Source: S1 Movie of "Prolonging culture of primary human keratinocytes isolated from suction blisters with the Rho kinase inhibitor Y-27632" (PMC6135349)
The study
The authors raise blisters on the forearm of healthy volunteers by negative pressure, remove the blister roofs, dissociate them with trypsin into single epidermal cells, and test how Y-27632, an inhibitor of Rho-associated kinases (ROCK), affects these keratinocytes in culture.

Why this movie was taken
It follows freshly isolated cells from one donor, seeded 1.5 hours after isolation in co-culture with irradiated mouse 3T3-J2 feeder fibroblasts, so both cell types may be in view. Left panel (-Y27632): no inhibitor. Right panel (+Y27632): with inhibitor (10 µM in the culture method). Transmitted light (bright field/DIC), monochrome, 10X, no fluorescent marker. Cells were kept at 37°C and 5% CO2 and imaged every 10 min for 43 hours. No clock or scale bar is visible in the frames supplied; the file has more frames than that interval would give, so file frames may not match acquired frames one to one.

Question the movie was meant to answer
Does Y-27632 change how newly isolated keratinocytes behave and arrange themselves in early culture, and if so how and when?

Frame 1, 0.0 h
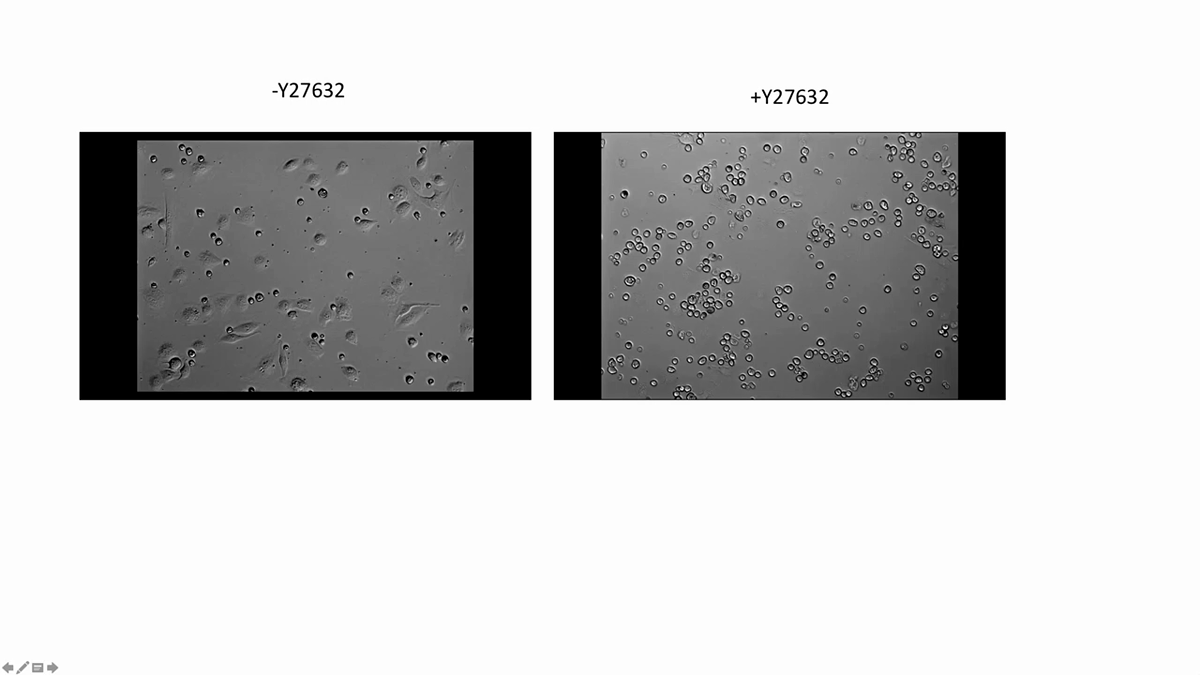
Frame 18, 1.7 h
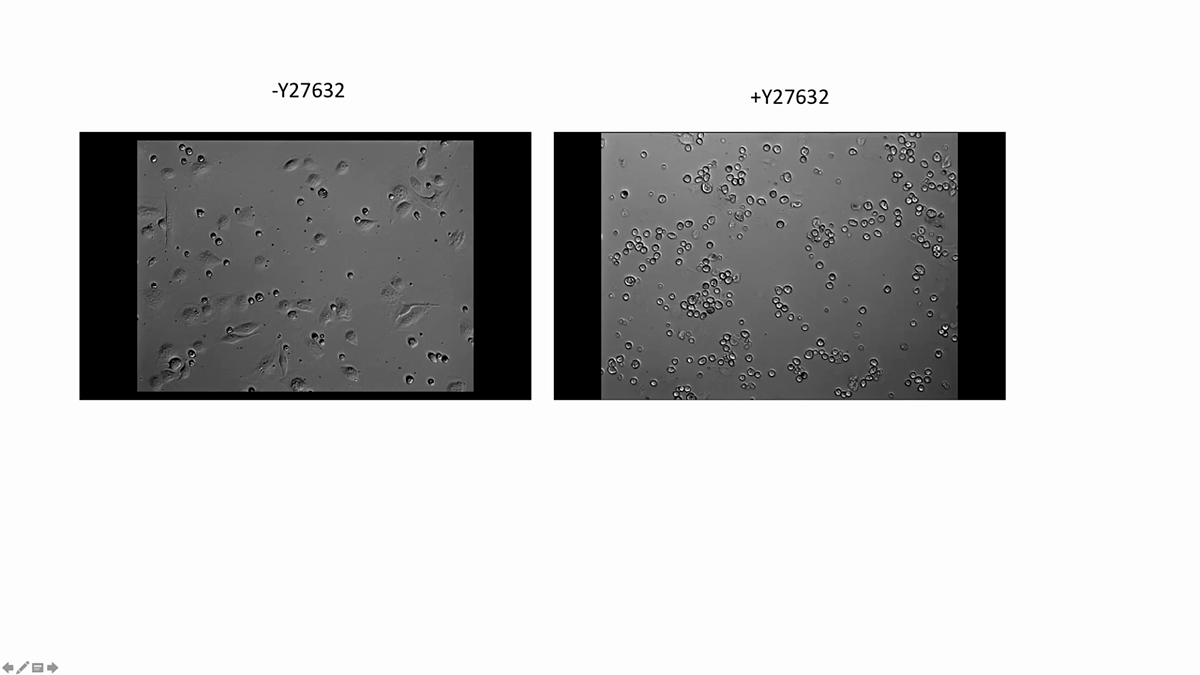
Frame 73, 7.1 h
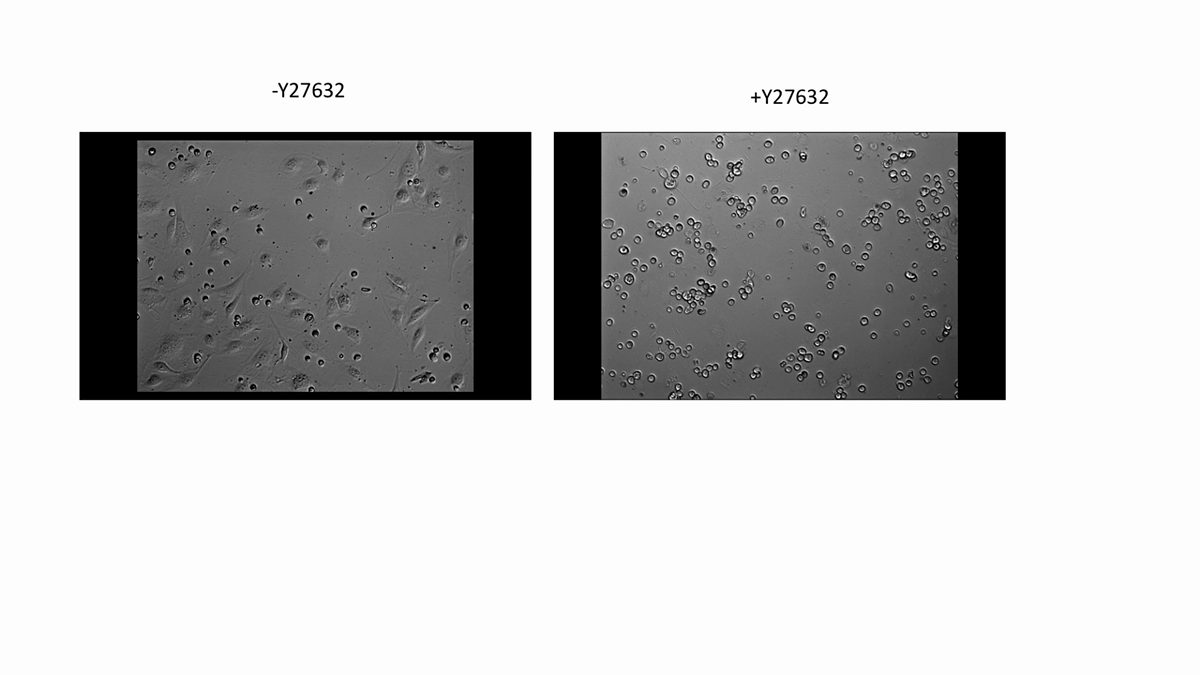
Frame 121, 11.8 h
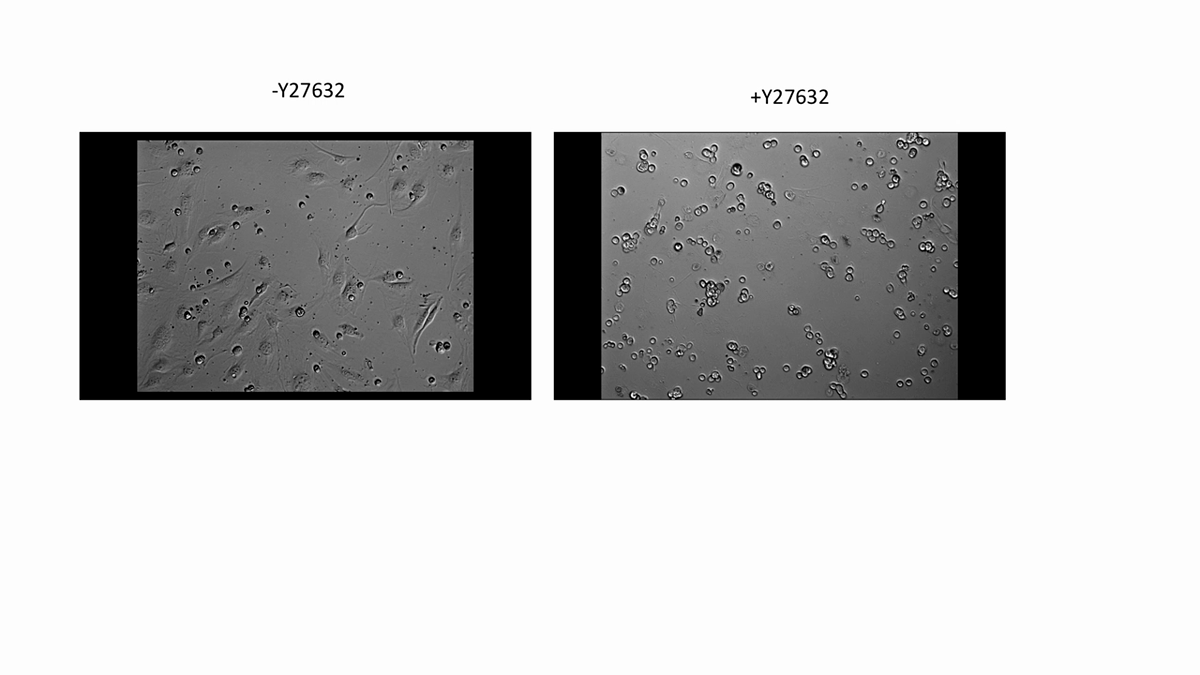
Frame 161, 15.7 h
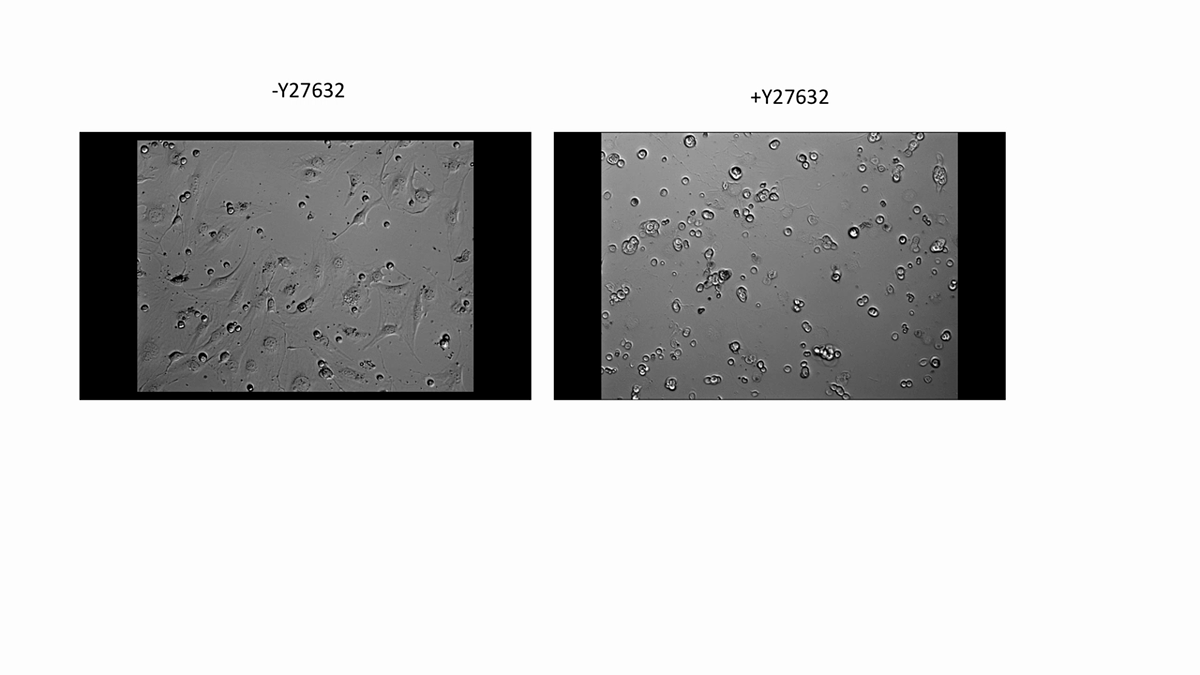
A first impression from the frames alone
An untreated group of 3-4 round cells condenses into one dense body that then stays put for about a day. Seen: three or four separate round refractile cells lie together at 0 h, draw into a tight trio by about 7 h, look like a pair or short column at 12-16 h, and appear as one dark, refractile oval body by about 17-21 h. That body barely moves until 43 h. The notes say untreated groups soon loosen, so this is an exception. Inference: the cells may have compacted or stacked, some may have died and been absorbed, or one may have entered another (entosis). Entosis is known to be promoted by matrix detachment, to need cadherin contacts and ROCK-driven contraction, and to be blocked by Y-27632. If it happens here, the inhibitor could preserve multicellular aggregates partly by preventing cells from consuming each other. The frames cannot resolve an inner cell.

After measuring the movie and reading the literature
Three round skin cells ball up, then part
Three untreated skin cells that seem to become one dark ball for about a day show at least two separate cells again at the end, so lasting merger of all three is ruled out, but these pictures cannot tell cells piled on each other from one cell temporarily inside another.

The test that would settle this, whether one cell encloses another, cannot be run on unlabelled 10X images. What follows is one reported event and one similar event, out of six untreated groups followed.

In the untreated well, three round cells touch at the lower right: large A, small B and dark C. C leaves at about 7 h and rejoins at about 11.5 h, while A and B compact together. By 16.4 h all form one compact object, which stays within 8 px of one spot. Its footprint falls from 183-200 to 134-138 px2. So the condensation is real, though not the steady tightening described.

It does not end as one body. At about 39 h two lobes part and the footprint returns to 188 px2. The authors' sharper S2 Fig shows two overlapping round cells at 43 h. A second untreated pair, lower left, is one round body from about 8 to 23 h and then shows two lobes, with no cell seen arriving. So 2 of 2 condensed groups reopened.

Was it two cells all along? A dark partition appears in 182 of 263 frames of the reported body, against 91 of 606 frames of 13 single round cells. That favours separate cells, though the controls are smaller. Counting bright spots does not discriminate: single cells score nearly as high.

Several results weigh against a confident verdict of simple stacking. At 12 h the second pair has a single smooth outline with a curl inside, as an engulfed cell might. The loss of footprint is about what three cells packed into one rounded mass of equal volume would give, enclosed or not. And B is last recognised at 15-16 h, while debris sweeps past; it may be hidden, dead, lost, spread or consumed. I still prefer adhesion, compaction and overlap, at about 65%, because poorly spread keratinocytes are known to cluster on feeders and no enclosing membrane is seen.

Reversible cell-in-cell states exist elsewhere: 4 of 13 inner MCF7 cells exited, and a ROCK-dependent entrapment resolves within hours in another cell pairing. Neither concerns normal keratinocytes.

The idea that the inhibitor preserves clumps by preventing cells from eating each other is untested. Compact multi-lobed bodies are seen with inhibitor at 12 h (not counted), but in a much denser well. The paper pictures both groups without comment. With two events, no labels and no other movie, interest is low.

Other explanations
1. Temporary cell-in-cell with exit, in one or both groups, about 12%. For: shared outline of the second pair at 12 h, near-circular reported body at 24-37 h, reopening in 2 of 2; exit occurred in 4 of 13 MCF7 cases. Against: no enclosing membrane resolved; partition usually visible in the reported body.
2. Lasting uptake of small cell B by A or C, about 10%. For: B not seen after 15.7 h; crescent on the A/B body at 12 h. Against: B is again a separate ring at 14.8-15.7 h; no visible enlargement of either final body.
3. Death or loss of B plus overlap of A and C: compatible with the main account and the most likely fate of B together with B being hidden. For: debris sweeps past at 16.1-16.9 h as the body tightens. Against: nothing recognisable as B is seen leaving. B might also be the spindle-shaped structure at 43 h.
4. Division of one cell, about 5% for the reported group. Against: partition before 39 h. For the second pair at 23.4 h, division of a survivor is not excluded.
5. Focus, drift or display artefact: unlikely; the authors' stills show the same end states.
The remaining 8% or so is unassigned.
ROCK part: untested. The 12 h +Y panel contains many compact multi-lobed bodies (not counted), the opposite of what blocked entosis would most simply predict, but that well is far denser.

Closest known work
Nearest opened: PMC5624876 (passages), entosis in adherent A431 and MCF7; inner cell degraded in 9 of 13 and exited in 4 of 13 MCF7 cases. Same: hours-long compound round body, sometimes reversible. Differs: tumour lines; enclosure shown by electron and confocal microscopy.
PMC8885815 (passages): transient entrapment of MDA-MB-231 in RPE1, resolves within hours, reduced by ROCK depletion or Y-27632. Differs: other cell pairing, labelled cells.
PMC6135349 (source, opened): pictures both groups, no comment.
PMC4055106 (passages): keratinocytes on feeders migrate and cluster; no obvious effect of Y-27632 on migration or colony formation. Passage 6, no compaction described.
PMC10508688 (passages): keratinocyte number falls 20% in 24 h without Y-27632, so loss of B would be unremarkable.
PMC6904747 (passages): colony motion; cites Tate 2015 on paired keratinocyte rotation, which I could not find, so a lead only.
PMC7026421 (opened, no passage matched): title only, Rho-ROCK in entotic death.
Left as new: only the suggestion, unproven, that fresh normal keratinocytes form such round compound bodies for 15-22 h and reopen. No paper on entosis in normal keratinocytes surfaced in my title/abstract searches, which is weak evidence of absence.

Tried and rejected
Drift script gave no output; later tracking is uncorrected for drift. The 'solo cell' trace jumped objects at 5.5-12 h and the second pair's area trace after frame 140 was contaminated: both discarded. Bright-lobe count rejected because single cells score as high as the body. Footprint loss rejected as evidence for stacking over enclosure (equal-volume estimate). A check rejected as the end state of the second pair: the pair had moved off at about 34 h. A +Y/-Y comparison rejected because densities differ greatly. The pale ghost rejected as a group member.

